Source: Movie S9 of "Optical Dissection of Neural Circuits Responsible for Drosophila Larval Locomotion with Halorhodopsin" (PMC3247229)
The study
The authors express halorhodopsin (eNpHR-YFP), a light-driven chloride pump that silences neurons under yellow light, in chosen Drosophila larval neurons, and test what those neurons do in peristalsis, the wave of muscle contraction that normally runs from posterior to anterior segments.

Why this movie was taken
It belongs to the spatially restricted silencing experiments. A third-instar larva (C380-Gal4 x UAS-eNpHR; motor and sensory neurons), fed the cofactor all-trans retinal, is dissected, pinned on a silicone dish and filmed during fictive locomotion. A 543-nm confocal laser is aimed at a restricted region of the nerve cord, to silence motor neurons of posterior segments at a time when anterior segments contract. Single view, 10x objective, CCD camera on the confocal microscope. The paper does not explain the red colour or give this movie's orientation, laser timing or scale. Capture was at 30 frames/s; this movie's playback speed is not stated, and no clock is visible in the frames supplied.

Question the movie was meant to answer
What do the body-wall muscles do before, during and after laser light is applied to motor neurons of segments posterior to those contracting?

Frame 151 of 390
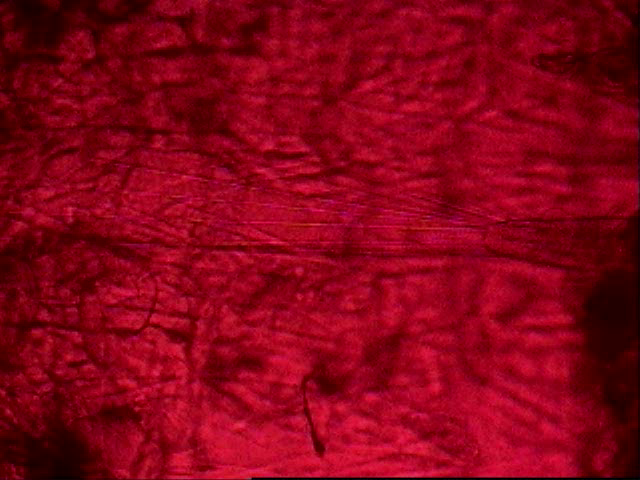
This is a dissected larval body wall with its motor circuit still attached. The ventral nerve cord appears to be the tapered, round-ended structure near the midline, and its segmental nerves stream from that tip as a bundle of fine, nearly parallel fibres that fans out over the muscles. Because these nerves run backward from the cord in larvae, the side they fan toward is probably posterior. Their motor axons release glutamate onto the segmentally repeated muscles, and central circuits normally recruit the segments in turn, so contraction travels from tail to head even in this pinned preparation.

C380-Gal4 puts halorhodopsin in motor neurons and also in some sensory neurons. Yellow-green light drives chloride inward, hyperpolarising the cells and opposing firing. Light on the cord region serving segments behind the contracting ones asks whether the wave ahead still needs those motor neurons to be active.

The muscles are intact and held stretched, with creased, overlapping fibres across the wall. The texture is denser around the far ends of the nerves, which could reflect shortening, but folding, overlying tissue or focus would look the same. One still frame cannot establish a wave, and no distinct laser spot is evident on the cord, so I take this as a reference posture with the silencing state unknown.

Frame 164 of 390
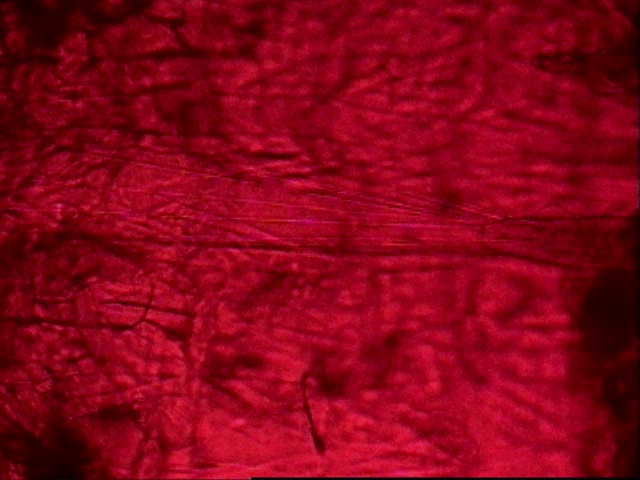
Muscles at the presumed tail end of the view have begun to contract on one flank. There the body wall shortens along the body axis by about 7%, while the wall just ahead is stretched and drawn toward the tail. This tailward slide shrinks steadily toward the cord, so the muscles beside the cord barely move, and the opposite flank, with its fine branching strands, shifts only slightly.

Because the wall is pinned, a segment that shortens must pull on its neighbours. Shortening at the tail with stretch in front of it is what motor neurons would produce by driving a posterior segment, and it would open a forward wave. Relaxation of muscles that had been shortened could also let the wall slide, but would not by itself compress the tail-most part, so I favour contraction. Muscles beyond the edge of view may be contracting too.

No advancing front has reached the segments near the cord, so a forward wave is not yet established. No laser spot is evident on the cord either, so this movement cannot be assigned to silencing or recovery.

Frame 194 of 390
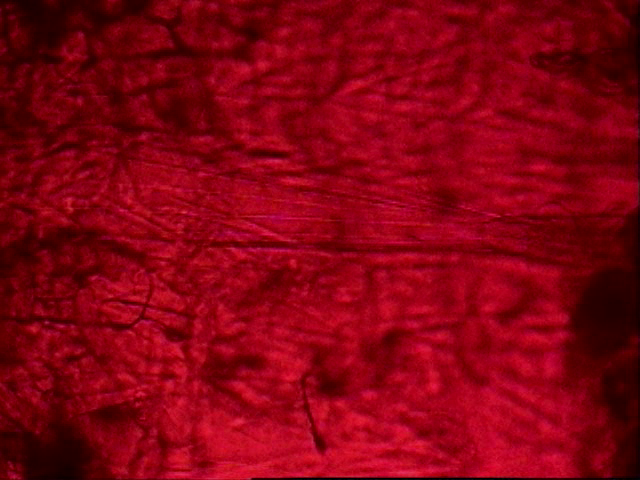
The tail-most segment in view reaches the peak of its contraction, about 15% shorter than at the start, and the wall behind the contraction begins to move the other way, toward the cord. The tailward slide of the wall ahead slows and levels off over the same frames. Under the distal nerves a dark strand or crease that was a single curve becomes an inverted V, clear by frame 179, and oblique folds sharpen beneath it; the fork then persists. Muscles beside the cord hold position.

Motor-driven shortening would gather the wall into such folds. A focus change as the wall lifts could sharpen them, but it would not account for the measured loss of length. Late in the interval, fresh shortening appears just ahead of the first segment while that one stays short. This is a first hint that motor neurons are recruiting the next segment forward, although one step does not make a wave.

The activity is still confined to the presumed posterior side. With no laser spot evident, silencing cannot be credited for the quiet muscles near the cord.

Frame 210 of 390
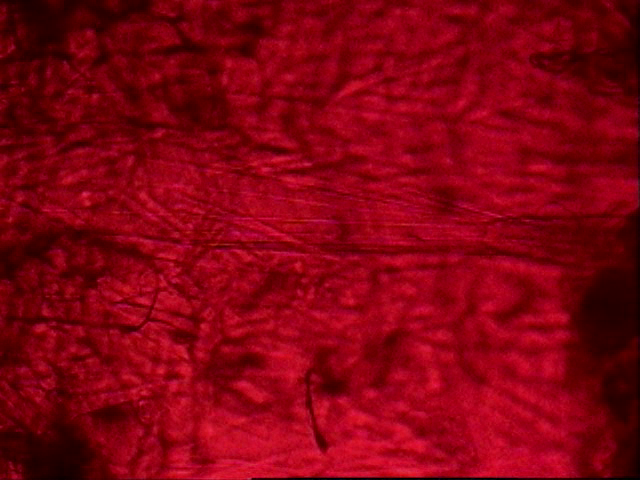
Contraction is now advancing from segment to segment toward the head. On the flank that contracted first, forward movement starts at the tail and then in each more anterior stretch, so the forked crease and its bright spot are drawn quickly toward the cord. The zone of fastest shortening has moved well ahead of the tail-most segment, and that segment has begun to lengthen again behind it. The opposite flank, with its branching strands, follows at less than half the distance. Muscles next to the cord stay almost still.

This is the order expected when motor neurons are recruited in sequence from posterior to anterior, with relaxation following. Elastic recoil of the posterior wall would not create a new shortening zone ahead of it, so recoil can be only a minor contributor.

No distinct laser spot appears on the cord, so this is the unlit forward wave, the baseline against which silencing can be judged.

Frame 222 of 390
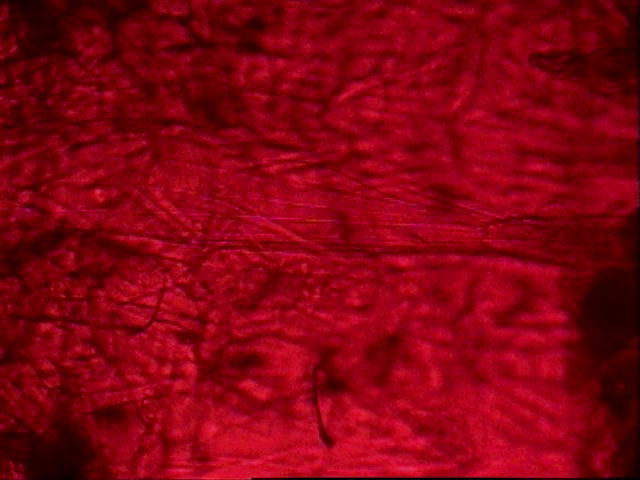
The contraction wave continues forward and has covered roughly half the distance from the tail edge of the view to the cord tip. Behind it, the tail-most segment lengthens rapidly as its muscles relax, and the forked crease and bright spot are carried quickly toward the cord. The isolated strand on the opposite flank, which barely moved before, now shifts clearly the same way. Muscles level with the cord tip slip slightly toward the tail.

Tissue therefore converges on the shortening zone from both sides. Active contraction between them does this; recoil of the posterior wall would push the tissue ahead forward rather than draw it back. The wall there is already about a fifth shorter than at the start.

Close to the cord, a nerve fibre that ran straight now bends into a small hook, probably going slack as its target muscles move closer.

No laser spot is evident, so this orderly spread shows the segments being recruited with their motor neurons unsilenced.

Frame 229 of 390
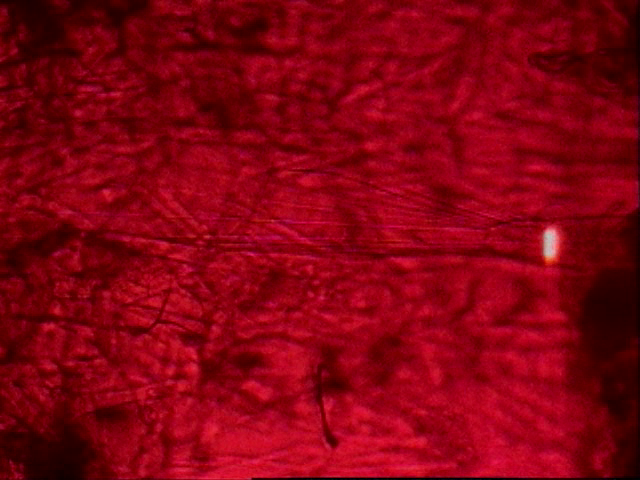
The silencing light has now arrived while the contraction wave is still well short of the cord tip. From frame 226 the laser strikes the cord near its tapered, presumed posterior end, forming a narrow band across it where motor neurons of posterior segments should lie. The changing length of the band probably reflects the scanning beam being sampled by the camera, not neuronal activity.

In lit neurons, halorhodopsin should now pump chloride inward and hold the membrane below firing threshold. C380-expressing sensory axons in the band could be affected too.

The wave shows no abrupt response. Behind it the most contracted stretch of wall reaches nearly a quarter shorter than at the start, while the zone of fastest shortening moves on toward the cord at about its earlier rate. The forward slide of the tail-most wall is slowing, but that wall was already relaxing before the light. Only the last four frames are lit, and activated muscle needs time to relax, so continued shortening does not yet argue against silencing. These frames mainly supply the 'before' state and the onset of light.

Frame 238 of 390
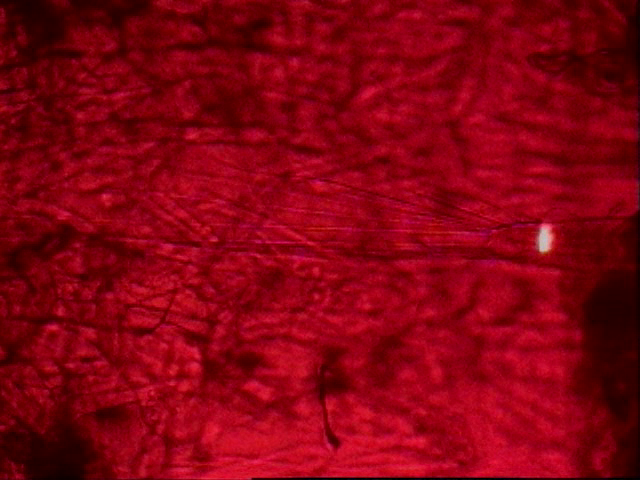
The contraction wave keeps travelling forward under continuous illumination of the posterior neuromeres. The zone of fastest shortening moves nearly level with the cord tip. Behind it, the stretch that was most contracted now lengthens quickly, and the tail-most wall stops moving. The isolated strand and the muscles beside the cord shift only slightly.

In cultured neurons halorhodopsin shifts membrane voltage within about a tenth of a second (PMC1808431), so the lit motor neurons have probably been hyperpolarised for most of this interval. Segments ahead go on being recruited, which fits drive from unlit motor neurons farther forward in the cord, although incomplete silencing cannot be excluded. The lengthening behind the wave could be the muscles of silenced neurons losing drive. The tail-most segment, however, relaxed in much the same way before the light, so ordinary relaxation behind a wave explains it equally well.

A nerve that was bowed now runs straighter into the cord, and its neighbours look sharper; the contracting wall may be shifting the nerves' path or depth.

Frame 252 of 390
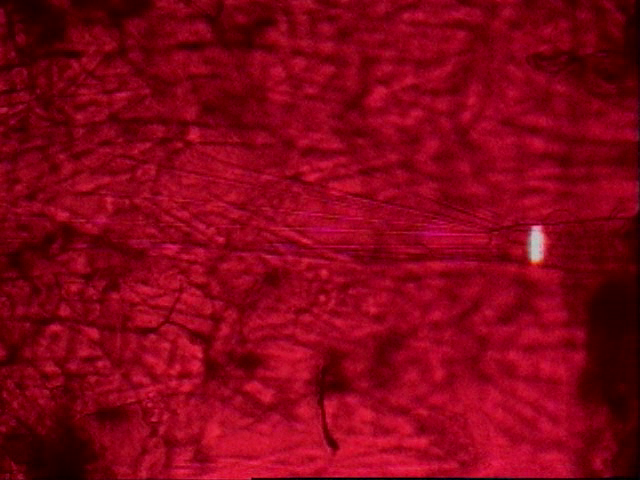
The wave reaches the level of the cord tip with the laser still on. On the flank that led, muscle folds from just behind the tip to level with it slide forward and the wall there shortens, while the relaxed distal wall hardly moves: the forked crease and the isolated strand stay almost in place. The forward pull thus has a visible source, a contraction passing through the middle of the view. On the opposite flank, similar shortening is just starting beside the tip.

Shortening weakens by about a third around frame 244 and then recovers and grows. A step from one segment to the next would produce such a dip; a brief effect of the light is possible, but the wave does not stall.

The beam itself creeps toward the cord tip while the tip stays put, so halorhodopsin is probably engaged in slightly more posterior neuromeres, and the band can span most of the cord's width. If the lit motor neurons are silenced, the segments now contracting do not seem to need them at this moment.

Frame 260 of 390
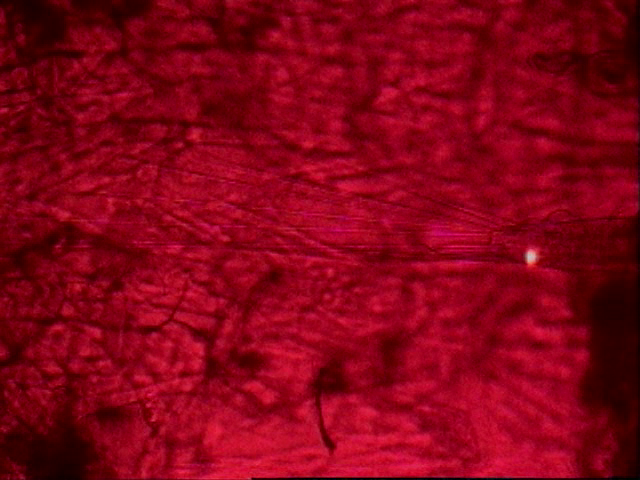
The contraction wave passes the cord tip, and both flanks now take part. Muscles beside the tip slide clearly forward, about as fast as anything so far in the movie, and the wall just ahead of the tip shortens strongly. Beyond that the wall moves progressively less, so the contracting segment is in view beside the cord rather than somewhere ahead of it. Behind it the intermediate wall is being stretched as it relaxes. The forked crease barely advances and the isolated strand slips back slightly.

This is a forward-travelling wave, with shortening in front and lengthening behind, moving under continuous light. The laser still crosses the posterior cord, drifting slightly nearer its tip. If halorhodopsin is silencing the lit motor neurons, motor neurons outside the beam are still driving their muscles in sequence.

The halt of the distal wall could include lost drive, but relaxation behind the wave has accompanied it from the tail forward, beginning before the light, so silencing is not needed to explain it.

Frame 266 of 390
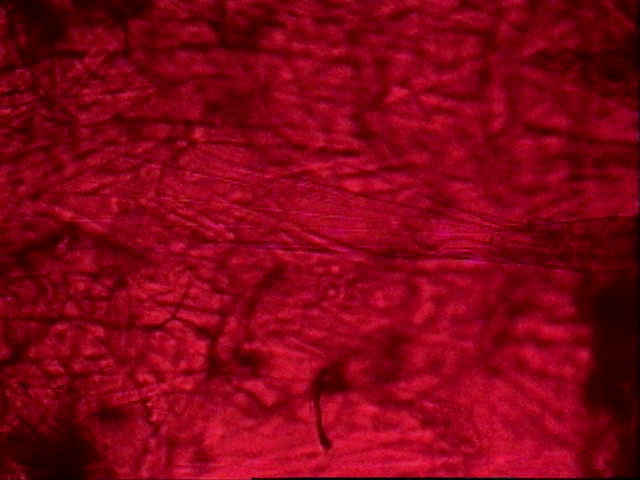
The posterior motor neurons are probably now free of halorhodopsin's pump current: the laser spot on the cord is gone from frame 261 and stays away for six frames, too long to blame on camera sampling of the scan. In cultured neurons the current shuts off abruptly when the light ends (PMC1808431), although circuit excitability may take longer to recover.

The wave shows no abrupt change at this switch. The wall beside the cord, just ahead of the tip, goes on shortening at nearly the same rate as under the light, and the muscles level with the tip slide forward at their fastest of the movie. The relaxed distal wall is dragged forward a little with them, while the isolated strand tilts and slips slightly back.

Because this contraction spans both lit and unlit periods, it is probably driven by motor neurons outside the beam. No posterior segment shortens again after light-off, so there is no immediate rebound; this brief interval cannot exclude a delayed one.

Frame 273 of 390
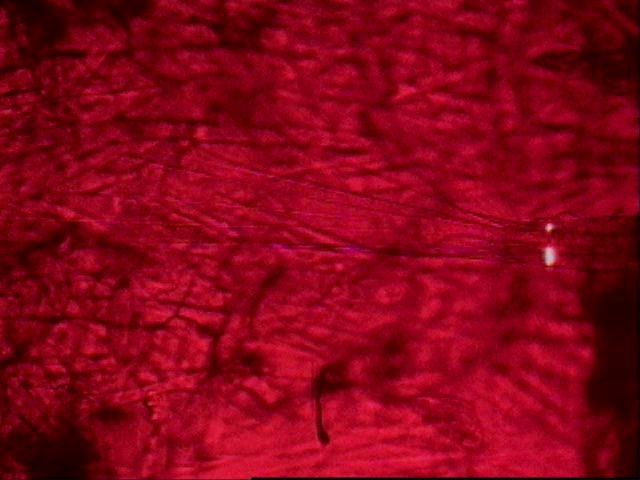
The wave is ending its passage through the visible wall as the light returns. The dark gap lasts until frame 271, and in frame 272 the laser again crosses part of the cord near its tip, so halorhodopsin should once more be pumping chloride into the lit neurons, including any C380 sensory axons there.

The wall just ahead of the cord tip reaches its greatest shortening, more than a quarter, and muscles beside the cord farther forward are still being drawn headward. Just behind the tip the wall is already lengthening, and the distal wall glides to a stop. The forward slide was slowing from about frame 266, so renewed silencing did not start that slowing, but the slide had not ended when the light came back.

The gap was also a brief test of release. The wall under the distal nerves does not shorten again, so there is no sign of a posterior rebound; those segments may simply have been in their resting phase. Only two lit frames are visible, too few to judge a muscle response.

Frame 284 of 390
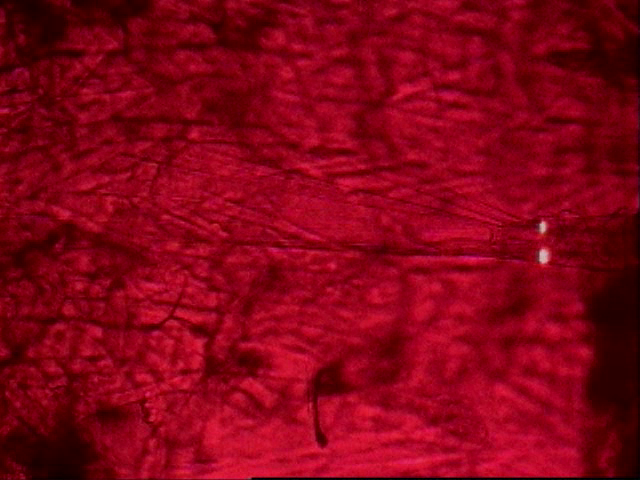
Relaxation now spreads forward through the wall while the laser stays on the posterior cord. The distal wall turns back toward the presumed tail first, from about frame 274. The muscles just behind the cord tip follow by about 280, and the wall level with the tip begins lengthening and slipping back near the end. The most anterior muscles in view, beside the cord, are still being pulled forward. The two flanks behave alike, though one moves less.

This order, tail first and head last, is what a passing wave leaves behind: each segment loses tension after its neighbour, and the stretched wall recoils. Silencing could have hastened it, because the segments level with the tip let go about ten frames after the light returned, but their slowing began in the dark and the sequence matches the relaxation already seen farther back.

The beam creeps slightly farther toward the tip, so halorhodopsin should keep silencing motor neurons there. Near the tip, several nerve fibres separate and run straighter, probably drawn taut or brought into focus as the wall shifts. No new wave starts.

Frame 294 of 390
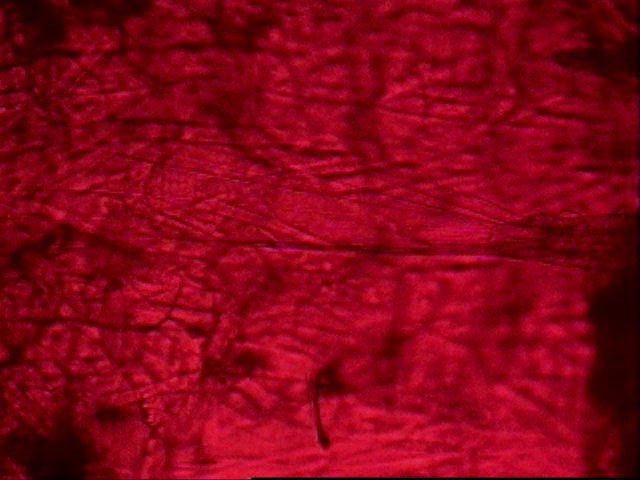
The posterior motor neurons are released from silencing a second time. The laser still crosses the cord at frame 286, is gone by 287 and stays off through 294, so the halorhodopsin current has probably stopped, although excitability may recover more slowly.

The muscles level with the cord tip are in their fastest relaxation. The wall there lengthens most quickly at about frame 286, with the light still on, and recoils toward the presumed tail together with the distal wall and the forked crease. This return then slows smoothly in the dark and is nearly over by 294. The isolated strand hardly moves. On one flank beside the tip, folds become more distinct by frame 286, perhaps as the slackening wall buckles.

The return bridges the switch without a jump, so it most simply continues the relaxation behind the wave. The muscles farther forward, beside the cord, stay shortened. No posterior segment shortens again and no new wave enters, which argues against a strong, immediate rebound at light-off, although these few frames cannot exclude a delayed one.

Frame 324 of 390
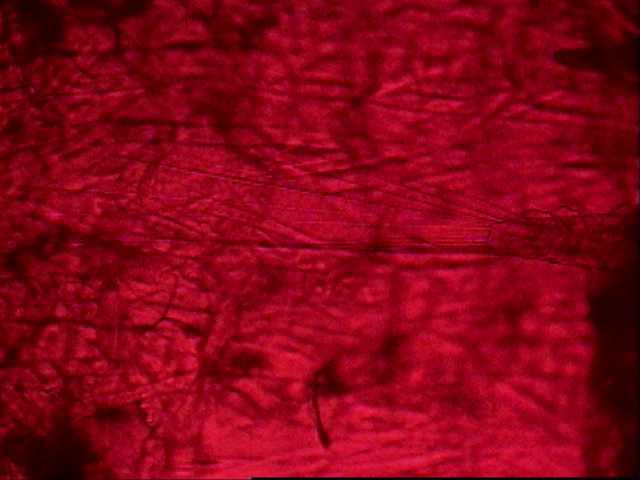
The body wall now recoils only slowly, with the posterior motor neurons unlit, and no new contraction enters. The forked crease, the folds level with the cord tip and the curved strand beneath the distal nerves creep a little farther toward the presumed tail, while the isolated strand and the cord tip hardly move. The creep begins to quicken in the last few frames.

The most anterior muscles in view, beside the cord, keep most of the shortening they gained as the wave arrived. Tension there probably holds the wall partly forward, so the slow creep behind fits relaxation that is still incomplete ahead. Nerve strands along the cord's edge are bowed into small loops, probably slack because their target muscles have been drawn forward, while several fibres leaving the tip run as straighter, clearer lines; a small focus change could add to that clarity.

No laser spot is evident, so the lit neurons have had longer to recover than in the first gap. Still no posterior segment shortens, which weakens the case for a delayed rebound. The circuit may simply be between waves, or excitability may still be reduced; the muscles alone cannot distinguish these.

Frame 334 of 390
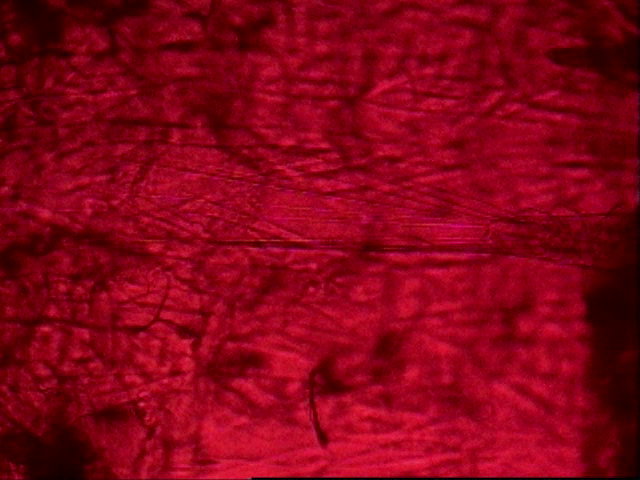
The body wall now slips toward the presumed tail faster and more uniformly, with the posterior motor neurons apparently still unlit. The forked crease, the tail-most wall and the muscles level with the cord tip move together by similar amounts, and the isolated strand somewhat less, gradually and without a jump, while the cord tip stays almost fixed. With so little difference in displacement along the wall, most of the visible segments are being carried rather than shortening themselves.

The change in length is concentrated ahead. The muscles beside the cord, which had stayed shortened since the wave reached them, are now lengthening. Release of that last contraction would let the whole stretched wall recoil at once. A fresh contraction beyond the tail edge of view could be pulling as well, but the tail-most wall is not yet being stretched more than the rest.

The curved fold under the distal nerves becomes a broader, straighter oblique band, possibly from strain, though softer focus could contribute. No segment visibly contracts, so this is best read as late relaxation, and the circuit's recovery after light-off remains untested.

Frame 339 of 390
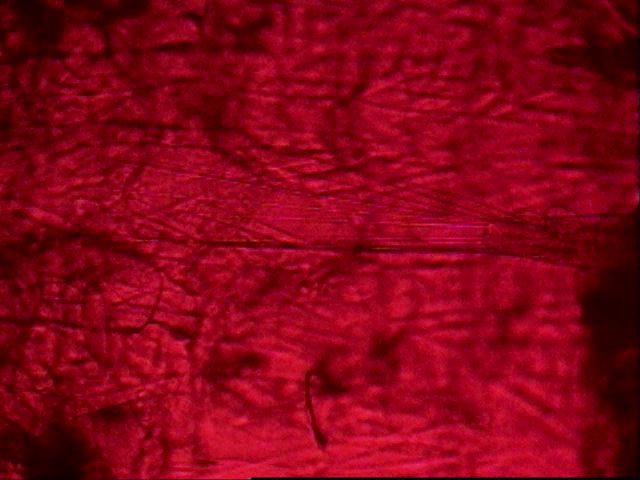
The body wall keeps sliding toward the presumed tail, now close to its fastest. Along the flank that led the wave, the distal wall and the muscles level with the cord tip move almost equally. Most of the lengthening still lies beside the cord, where the last shortened muscles are letting go. On the opposite flank the distal wall, with its curved strand, moves farther than the isolated strand, so that side is being stretched somewhat.

The near-uniform slide favours recoil as tension is released ahead. The extra distal stretch on one flank leaves room for a pull from motor-driven contraction beyond the tail edge of view, but no segment in view shortens clearly, so a new wave is not established.

Beside the cord, nerve strands are still bowed into the small loops seen earlier, probably because their targets have not yet returned to their starting positions.

No laser spot is evident, so the posterior motor neurons should be free to fire.

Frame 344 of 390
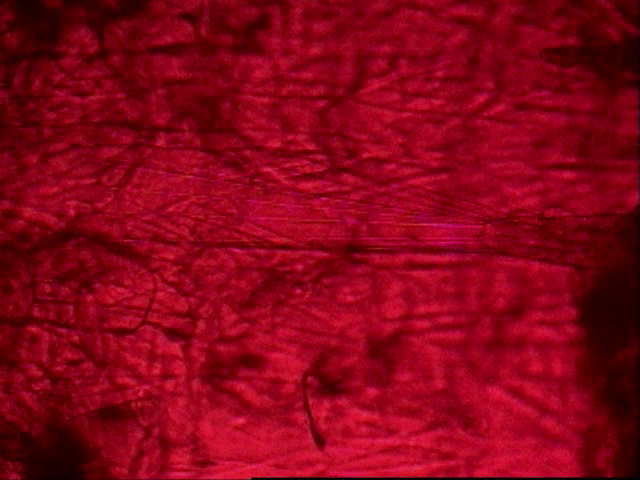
The whole wall is moving tailward at its fastest, and a fold is rising beneath the distal nerves. There the broad oblique band darkens and bends gradually into an arch. The curved strand beside it, the forked crease and the muscles flanking the cord tip all keep sliding tailward, the isolated strand least.

An arched fold could mean that motor neurons are shortening muscles nearby and gathering the wall. The wall around it, however, shows no clear loss of length: the tail-most part moves at least as far as the part ahead, whereas the tailward slide before the laser came with clear shortening at the tail edge. So the likeness to that earlier phase is only partial. Slack tissue piling up, or a focus change as the fold lifts, would look similar, and contraction beyond the edge of view remains possible.

No laser spot is evident. Nothing here shows that posterior motor output has resumed, and there is no abrupt rebound.

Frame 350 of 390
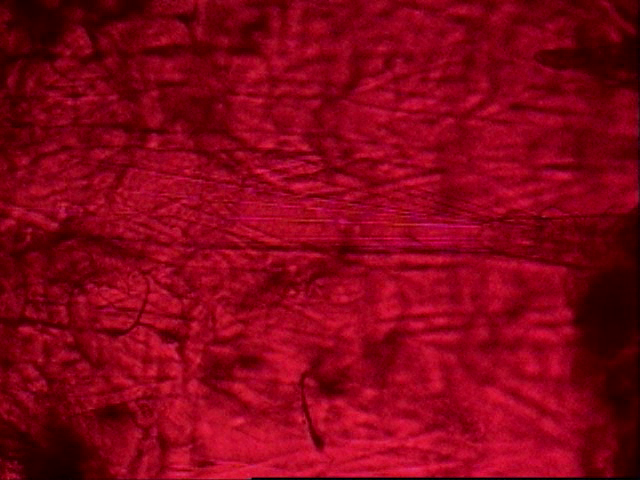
The wall is still being drawn toward the presumed tail, and the posterior segments have not reversed into a forward stroke. The curved strand and forked crease beneath the distal nerves keep sliding tailward by small, steady steps, and muscles flanking the cord tip move with them nearly as far. The isolated strand moves only about a third as far. By now the wall of the leading flank has returned roughly to where it lay before the wave.

The arched fold tightens into a more compact peak, which would fit gathering by nearby contraction, but the tail-most wall still shows no measurable shortening, so the fold alone is weak evidence. The slide is now very slightly greater toward the tail than near the cord, so a pull from behind may be adding to release from ahead.

The cord tip shifts slightly tailward, perhaps because the segmental nerves and stretched wall tug on it. The lesser movement of the isolated strand argues against simple drift of the whole preparation.

No laser spot is evident, so posterior motor neurons should be free to fire, but a new wave remains unproven.

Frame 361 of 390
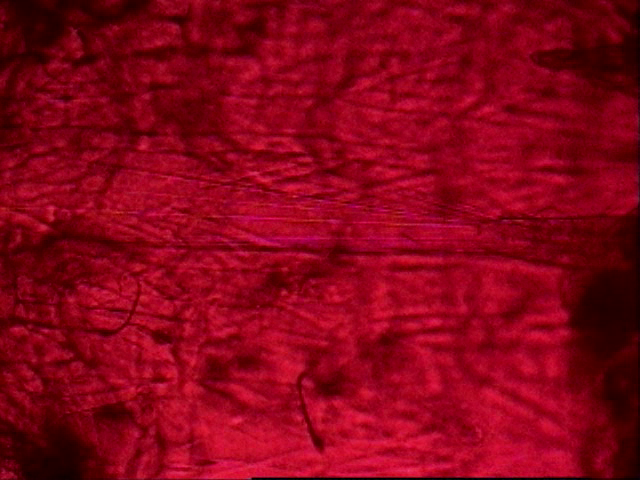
The wall is now being stretched toward the presumed tail, and the forward stroke has not begun. The slide is greatest in the tail-most wall and falls to about half that level with the cord tip, so the wall between lengthens. This gradient points more to a pull from the tail than the uniform slide before it did. The isolated strand tilts as its midline end shifts a little tailward and its lateral end stays put.

Beside the cord, the nerve strands that had been bowed into loops are drawn out nearly straight, which fits returning tension as their target muscles slide back.

Beneath the nerves, the compact fold lengthens into a smoother dark ridge instead of gathering further, so the fold does not mark shortening entering the view. The tailward phase has also outlasted the one before the laser. Motor-driven contraction beyond the edge is plausible, but slow relaxation of the whole wall may contribute. No laser spot is evident, so posterior motor neurons should be free to fire, yet no segment in view clearly contracts.

